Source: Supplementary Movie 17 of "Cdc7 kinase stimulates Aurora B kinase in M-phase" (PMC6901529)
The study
The authors ask whether Cdc7, a kinase known for its role in starting DNA replication, also acts in mitosis and in the spindle assembly checkpoint. They use kinase assays, Cdc7 inhibitors and cell lines in which Cdc7 can be degraded rapidly by adding auxin.

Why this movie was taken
It is the new-medium condition, with no auxin and no spindle drug listed, in a set that also includes auxin, paclitaxel and nocodazole. The cells are human HCT116, clone #2, with Cdc7 tagged with an auxin-inducible degron and mClover (a green fluorescent protein). In this experiment, cells were treated at about 7.5 h after release from a thymidine block and imaged on an Olympus LCV110 time-lapse microscope. The file is a single greyscale panel that looks like transmitted light; the channel is not stated, and no marker colour is visible in the two frames checked. There are 40 frames; the printed clock runs from 00:00:00 to 06:24:36 (read as h:min:s), about 10 min per frame. No scale is given. The last frame has very low contrast.

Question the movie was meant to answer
How do these cells behave over time in new medium, and how long does each one spend in M-phase?

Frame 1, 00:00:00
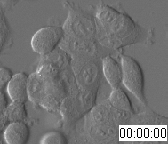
These HCT116 colon carcinoma cells are a synchronised population reaching division: about 7.5 h after thymidine release, most should be in late S phase or G2, with the first already in mitosis. To enter mitosis, a human cell activates Cdk1–cyclin B, condenses its chromosomes, dismantles its nucleoli and nuclear envelope, and rounds up as its adhesions loosen and its actomyosin cortex stiffens. The spindle assembly checkpoint then restrains APC/C until kinetochores are attached, after which the chromatids separate and the daughters cleave and respread. M-phase length can therefore be read approximately from rounding to division. Without auxin, degron-tagged Cdc7 should persist, so this movie gives the baseline for asking whether Cdc7 supports that checkpoint.

Most cells in the central cluster are still in interphase: they are spread and adherent, and the clearest have a smooth nuclear outline enclosing prominent nucleoli, so their envelopes are intact. Several cells at the cluster's edge are rounded and thick, with steep margins and no visible nucleus, and are probably in mitosis. Two tapered neighbours meet end to end at a narrow neck, as daughters do late in cytokinesis, although two separate cells in contact could look similar. A third tapered cell beside them is thick and shows no nucleus. The relief-type contrast does not resolve chromosomes clearly.

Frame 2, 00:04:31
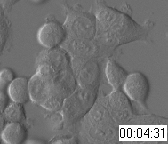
One cell in the tapered group has rounded up. It has pulled from a spindle shape into a thick, near-spherical body with no visible nucleus, leaving a thin tail still attached to the substrate. Mitotic entry would do this: Cdk1 activity loosens focal adhesions while RhoA-driven actomyosin tension and osmotic swelling round the cell, and retraction fibres hold it in place. It is a good candidate for starting an M-phase clock, but I see no condensed chromosomes, and a migrating cell releasing its rear could look similar.

The rounded cell at the cluster's upper edge has also gone from ovoid to nearly spherical, as if cortical tension now outweighs its adhesion to its neighbour. In the tapered pair joined at a neck, the lower cell has flattened, and nucleoli are visible in that area. A daughter re-entering G1 would respread in this way, so the pair may have just completed division. The large central cells keep their nuclear outlines and nucleoli. No cell has visibly cleaved in this interval, and only about four and a half minutes have passed by the clock.

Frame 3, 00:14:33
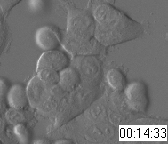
The crowded cells of the central cluster are rearranging their contacts and cortex within ten minutes, and some are rounding. What looked like one thick mass now resolves into separate bodies: a domed cell with a sharp, taut edge, a small rounded cell that holds a nucleolus-like structure, and a smooth, bulging cell beside it. The dome and the smooth cell, neither with a clear nucleus, are the best new candidates for mitotic entry, since rising cortical tension would lift them above their neighbours and envelope breakdown would erase their nuclear outlines. The dome appeared where a lower, spread cell lay at 00:04:31, so its rounding is less than about ten minutes old. A focus shift may have helped reveal all three.

The tailed cell has lost its sphere and grown longer along its tail, with an uneven outline. Anaphase elongation at the start of cleavage would do this, but so would a motile cell respreading, and I see no complete furrow. Its tapered neighbour has contracted into an oval that shows nucleus-like structure, so it is probably in interphase. The rounded cell at the upper edge stays uncleaved, while several spread cells keep their nucleoli.

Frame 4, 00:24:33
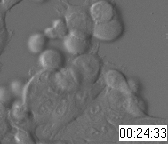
Cells have begun to divide. The formerly tailed cell is now two bodies, a small blurred one at the free margin and a second lying where its tail had been, 20–25 minutes after I first saw it spherical. Chromatid separation and cleavage would produce this, and no other cell lay beside that margin to supply the second body. At the upper edge, the large sphere has given way to a smaller sphere and a lobed, bleb-like body, each about two-thirds to three-quarters of the former width. That is roughly what two daughters sharing one cell's volume should measure, and blebbing is common in late cytokinesis. I did not catch either furrow in the act, so both are inferred from one body becoming two.

Other cells are rounding. The central dome has tightened into an even sphere, and its smooth neighbour has become lumpy. A smooth, domed cell with no visible nucleus has risen beside the upper cells where the tissue was flat. The broad triangular area at the top has pulled in its edge to form two thick, adjoining bodies. The upper one still shows a nucleus-like outline, so these are more likely neighbouring cells contracting than daughters. Nucleoli persist in the flat lower cells, which remain in interphase.

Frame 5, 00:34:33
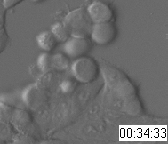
The central dome, round since 00:14:33 and a sphere at 00:24:33, has probably cleaved: two smaller bodies now lie side by side in its place, each about 70% of its former width. Its M-phase, judged by shape, lasted between 10 and 30 minutes from rounding to cleavage. I did not see the furrow itself, and the lumpy neighbour, now shrunken, could have supplied one of the bodies. The two small cells at the upper edge are now granular and irregular, which fits blebbing daughters finishing cytokinesis.

The clearest new mitotic entry is the large central cell beside the smooth dome. Within ten minutes it has changed from a broad, partly spread body into a sharply bounded sphere with an even interior and no visible nucleus. That speed fits mitotic rounding, in which cortical actomyosin tension and osmotic pressure rise as adhesions are released, and the even interior is consistent with envelope breakdown. The lower body of the upper pair has also become rounder and stays smooth, while its partner keeps a nucleus-like outline, so the two are probably at different cell-cycle stages.

The tailed cell's two bodies and their tapered neighbours have flattened into a broad sheet, as daughters do when Cdk1 activity falls and adhesions reform.

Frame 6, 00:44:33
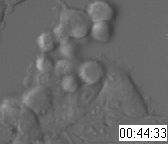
The central rounded cell is holding its shape: it stays a near-sphere with no visible nucleus and no furrow, having shifted only slightly. A cell in prometaphase or metaphase would do this, its cortex under tension while the checkpoint holds APC/C back until the kinetochores are attached. At least ten minutes of sustained rounding strengthens its candidacy, although chromosomes remain unresolved.

Above it, the broad, flattened cell has become a thick body with a bulging lower margin, and the smooth dome beneath it has been replaced by a narrower, blurred body. The dome may have divided, with the bulge and the narrow body as its daughters, or it may have moved up against its neighbour while that cell began to round; I can't separate these. The lower body of the upper pair has narrowed rather than held a sphere, so it is less convincing as a mitotic cell.

The small flank cells keep changing outline and granularity while staying much smaller than the spheres that preceded them, as expected of daughters blebbing before they respread. The spread cells at the right stay flat and are probably in interphase or early G1.

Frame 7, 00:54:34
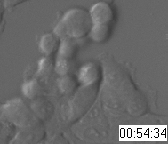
A new cell is probably entering mitosis. Directly beneath the central rounded cell, the flat cell that still showed a nucleus at 00:44:33 has become a thick, smooth, sharply edged elongated body in which I no longer see that nucleus. Loss of adhesion, rising cortical tension and envelope breakdown would do this together, although crowding by the sphere could also thicken it. This sets a rounding start, within ten minutes, for timing its M-phase.

The central rounded cell is no longer an even sphere. It is smaller and more irregular, with a raised ridge across it. The ridge might be an early furrow, segregating chromosomes or just cortical folding, so it may be leaving mitosis, but I see no pair of daughters or midbody.

The broad upper cell has withdrawn its upper process and tightened into a smooth dome, probably by losing adhesion as cortical tension rises. The upper pair remains joined at a waist, with no new separation. The spread area on the right has pulled in one margin, leaving thin fibres behind. A nucleus-like outline is becoming clear where one of the tailed cell's two bodies flattened, which fits a daughter rebuilding its envelope.

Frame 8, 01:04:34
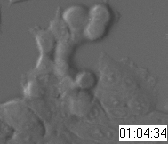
The first daughters are respreading. The small rounded cells along the cluster's flank have become angular, with taut concave margins and fine projections, as expected when Cdk1 activity has fallen and actin-driven protrusion and new adhesions outweigh cortical tension. They took about 30 minutes to do so after appearing as small paired bodies. On the right, the spread sheet has pushed its margin back out as a thin, ruffled edge, and separate nuclei with nucleolus-like spots now occupy the places where the tailed cell's two bodies flattened. Two nuclei where one cell had rounded strongly supports that division.

The small central cell is an even sphere again but only about three-quarters of its earlier width, or roughly half its volume. It may therefore be one daughter of the earlier sphere, with the body on its left as the other, although that body could be an older neighbour. The cell beneath has shortened from an elongated body into a broad, round one, continuing its probable mitotic rounding.

The upper dome now appears as a smaller, smooth dome on a stalk beside a flat, spiked cell, so it was probably two overlapping cells. In the upper pair, the waist has become shallower and the outline bean-shaped. A progressing furrow would deepen, so this argues against active cytokinesis there.

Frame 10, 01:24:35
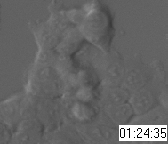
The body beneath the small central sphere has divided. It became a full sphere at 01:14:34, then two lumpy bodies of similar width now lie on either side of a dark groove exactly where its middle had been. Chromatid separation followed by actomyosin ring constriction would do this, and the lumpy surfaces fit the cortical blebbing common in dividing cells. The small sphere above has lost its smooth outline but is still visible as a separate lump, so it need not have supplied either half. This cell was flat with a nucleus at 00:44:33 and thick by 00:54:34, so its rounding-to-cleavage interval is between 20 and 40 minutes, the best M-phase estimate so far.

Meanwhile the cluster's upper cells are respreading. The dome briefly became a sphere, then merged into the flat sheet. The bean-shaped body lost its waist, then flattened into a pointed cell with a nucleus-like outline. This further weakens the case for cleavage in that pair and suggests reversible rounding, although mitotic exit with an unseen division is possible. The large spread area, still showing nuclei and nucleoli, has advanced toward these cells, probably by lamellipodial protrusion, and partly closed the gap.

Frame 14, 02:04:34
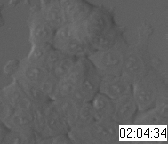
The cluster is respreading into a thin, nearly continuous sheet, probably as cortical tension relaxes and Rac/Arp2/3-driven protrusion and new adhesions pull the cells flat. The two lumpy daughters in the centre lose their height within about 10–20 minutes and merge into the sheet, the gap above them narrows to small dark junctions, and the tall upper mass flattens more slowly. Nucleus-like outlines with nucleoli become visible across the newly flattened area, so most of these cells are now in interphase.

Mitotic exit explains this best where I saw one sphere become two: falling Cdk1 activity permits respreading, envelope reassembly and nucleolar reformation, which would put these cells in early G1. In the same experiment's nocodazole movie, where the checkpoint should stay active, rounded cells instead remain round for hours, so rounding at this stage is mostly M-phase and not a reaction to the medium change. Some cells that flatten here, such as the upper pair, never looked clearly mitotic and may simply have been piled together. A small cell with a ring-like structure appears at a junction near the former lower body; it could be a daughter or an uncovered neighbour. No new rounding is visible.

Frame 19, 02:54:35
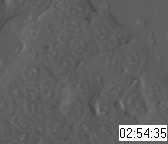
The cluster's cells have nearly finished flattening into a sheet, and none that I can follow enters or leaves mitosis. The tall upper mass sinks over about 30 minutes into several spread cells with separate nuclei and nucleoli. It was therefore probably interphase or early G1 cells piled together, which further weakens the mitotic reading of the upper pair there. The sheet also widens along its left flank, probably by lamellipodial protrusion.

To the lower right, neighbouring cells keep remodelling their contacts: one cell's border sharpens, fades, then reappears with taut edges within 10–20 minutes, leaving a narrow ridged cell area by the end. Fluctuating actomyosin tension at cell junctions could do this; rounding for division would instead have produced a sphere. The small junctional cell keeps a nucleus-like ring beside a persistent gap, so it is probably in interphase, its origin still unknown.

About 10.4 h after release, the absence of new rounding suggests that the cells in this field that were going to divide in this synchronous wave have mostly done so, although a delayed minority can't be excluded.

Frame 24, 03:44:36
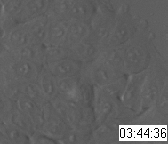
The cells are closing the remaining spaces and consolidating into a flat epithelial sheet, with no new mitosis. On the left flank, the sheet's edge advances over roughly 30 minutes until it meets the neighbouring cells and the bare notch disappears. Lamellipodial protrusion followed by cadherin-based adhesion would probably do this. Nucleoli remain visible across the sheet, including in newly flattened areas, so most cells are in interphase.

The small junctional cell spreads too: its thick margin subsides into a long, straight border, and its sharp ring gives way to a flatter area with nucleolus-like spots. The ring was small beside neighbouring nuclei, so it may have been a large nucleolus or vacuole instead of the nuclear outline I suggested. Its right-hand neighbour's border again fades and returns, ending taut between two thick vertices, which suggests fluctuating junctional tension.

About 11.2 h after release, there is no further M-phase to time; cells that divided earlier are probably in G1.

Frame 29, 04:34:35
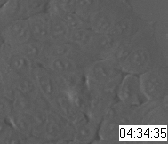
The narrow cell at the lower right is drawing itself in from its neighbours while the rest of the sheet stays flat. Over the first 10 minutes its faint outline becomes a sharp, raised border. Its flat upper edge then curves into a dome by about 30 minutes, with dark clefts persisting on either side. Sustained actomyosin tension with partial loss of cell-cell adhesion would do this, or crowding by its neighbours. This border now lasts about 40 minutes, so it is more stable than the fading and returning I described earlier. The cell stays elongated and keeps nucleolus-like granules instead of becoming a smooth sphere, so it is probably in interphase, though early rounding can't be excluded.

The junctional cell's long, straight border dissolves within about 20 minutes, and a short, thick-edged cleft appears nearby at the end, so contacts are still remodelling. Nucleoli persist across the sheet. At about 12.1 h after release, no M-phase can be timed.

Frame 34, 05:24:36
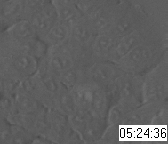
The narrow cell at the lower right is flattening back into the sheet, so its doming was a reversible contraction and not the early rounding I had left open. Its curved upper and left borders fade within about 10–20 minutes, and nucleolus-like granules stay visible as it broadens. Only the contact with its right-hand neighbour persists throughout, as a raised, fairly straight ridge, which suggests that this junction stays under tension while the cell's other margins relax and re-adhere.

Tension seems to be rising elsewhere instead. On the left flank, a cell gains a sharp, curved margin over the last 10–20 minutes, with dark clefts running up from it. It still holds clear nucleolus-like spots, so it is probably in interphase, pulling on its neighbours or being squeezed by them; with nucleoli present, mitotic entry would have to be very early. A thick-edged margin beside a small oval profile also appears at the lower right, its identity unclear. At about 12.9 h after release, I can trace no rounding-to-division sequence.

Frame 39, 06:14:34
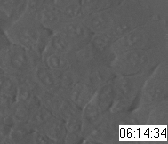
The cells stay in a flat sheet but keep pulling at their junctions, and the narrow lower-right cell is parting from its right-hand neighbour. A dark cleft opens at the base of their ridged contact within about 20 minutes and then persists for 30, so the junction I described as staying under tension has probably partly given way, through actomyosin pull or retraction of one cell. The narrow cell's left border sharpens for 10–20 minutes, then fades, and the small oval profile beside it disappears, more like a transient bulge or overlap than a rounded mitotic cell.

The left-flank cell's curved margin also relaxes quickly while nucleolus-like spots remain in that area, so I no longer consider it a candidate for early mitosis. New taut borders appear among its neighbours and around a broad upper-right area that holds two nuclei, each with nucleolus-like spots and with a faint line between them, so it is probably two adjacent cells. At about 13.7 h after release, interphase remodelling dominates and no second round of mitosis has begun, as expected for cells only a few hours past their last division.

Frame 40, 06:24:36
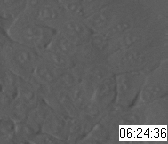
The sheet ends the movie still trading tension between its junctions, with no cell rounding or dividing. In the last ten minutes the narrow lower-right cell's left border has become a sharp, nearly straight line and its curved upper margin has flattened, giving it a taut, box-like outline. Actomyosin pulling along those contacts could do this, as could pressure from neighbours. The cleft on its right has narrowed and the ridge above it has faded. I called this a parting of the two cells, but it now looks more like a partial gap that can close again, probably by re-adhesion or local spreading.

Elsewhere, the taut border through the lower centre has largely relaxed, and nucleolus-like spots persist across the sheet, so most cells are probably in interphase.

At about 13.9 h after release, the M-phases of this field remain those of the first hour and a half: cells rounded, probably cleaved within about 10–40 minutes, and respread. None that I could follow was held in M-phase, so these Cdc7-replete cells appear to divide promptly, though shape alone can't show whether their chromosomes segregated correctly.

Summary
To divide, an HCT116 cell loosens its adhesions, stiffens its cortex and rounds up, waits for kinetochore attachment, then cleaves and respreads. Here that sequence can be followed by shape, although chromosomes are not resolved. At 00:00:00 spread interphase cells with nucleoli sit among several smooth, rounded ones. A spindle-shaped cell becomes a sphere by 00:04:31 and two bodies by 00:24:33, and two nuclei later appear in their places. The sphere at the cluster's upper edge also becomes two smaller bodies by 00:24:33. A central cell domes up at 00:14:33 and is probably two by 00:34:33. Another, flat with a nucleus at 00:44:33, thickens by 00:54:34, is a sphere at 01:14:34 and two grooved, lumpy bodies at 01:24:35. The daughters bleb, then respread within roughly 30 minutes. By about 02:04 most cells are flat, and by about 03:44 cells with nucleoli cover most formerly bare substrate. Through 06:24:36 they remain flat, shifting tension between junctions, with no further rounding that I can trace. Some early contraction, such as the upper pair's, was probably not mitotic.

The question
The movie answers this mostly, within its ten-minute sampling. Cells round, cleave and respread in the first 1.5 hours, then stay as a flat interphase sheet. Three cells give approximate intervals from rounding to two bodies: about 10–25 minutes, 10–30 minutes and 20–40 minutes. These are shape-based and may miss early prophase; furrows fall between frames, and identities are least certain in the crowded centre. I see no sustained mitotic arrest. In the companion nocodazole movie, rounded cells accumulate and stay round to the end, which supports reading the brief rounding here as normal M-phase. One field of untreated cells can't itself show whether Cdc7 supports M-phase or its checkpoint; in the nocodazole-plus-auxin movie the cells end flat, which is where that question is tested.

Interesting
1. Rounding is confined to roughly the first 1.5–2 hours. This is probably one synchronised mitotic wave; a response to the medium change is less likely, because several rounded cells became two and nocodazole prolongs the rounding. I am fairly sure of the cause for those cells and unsure for the upper pair. A histone H2B reporter with phospho-H3 staining would settle it.

2. Clumped cells become a sheet covering bare substrate by about 03:44. Daughter spreading contributes, since two nuclei appear where one cell had rounded; interphase protrusion and migration into the field could add to it. I am confident about the coverage, not the shares. Nuclear tracking would measure the rise in cell number; blocking Arp2/3 would test whether protrusion drives closure.

3. Junctions in the flat sheet sharpen and relax within 10–20 minutes, and a cleft beside the narrow lower-right cell is open by 06:14 and narrows by 06:24. Fluctuating actomyosin tension is likely, although crowding or focus shifts could contribute. E-cadherin and myosin II imaging, laser cutting of junctions and ROCK inhibition would test this.

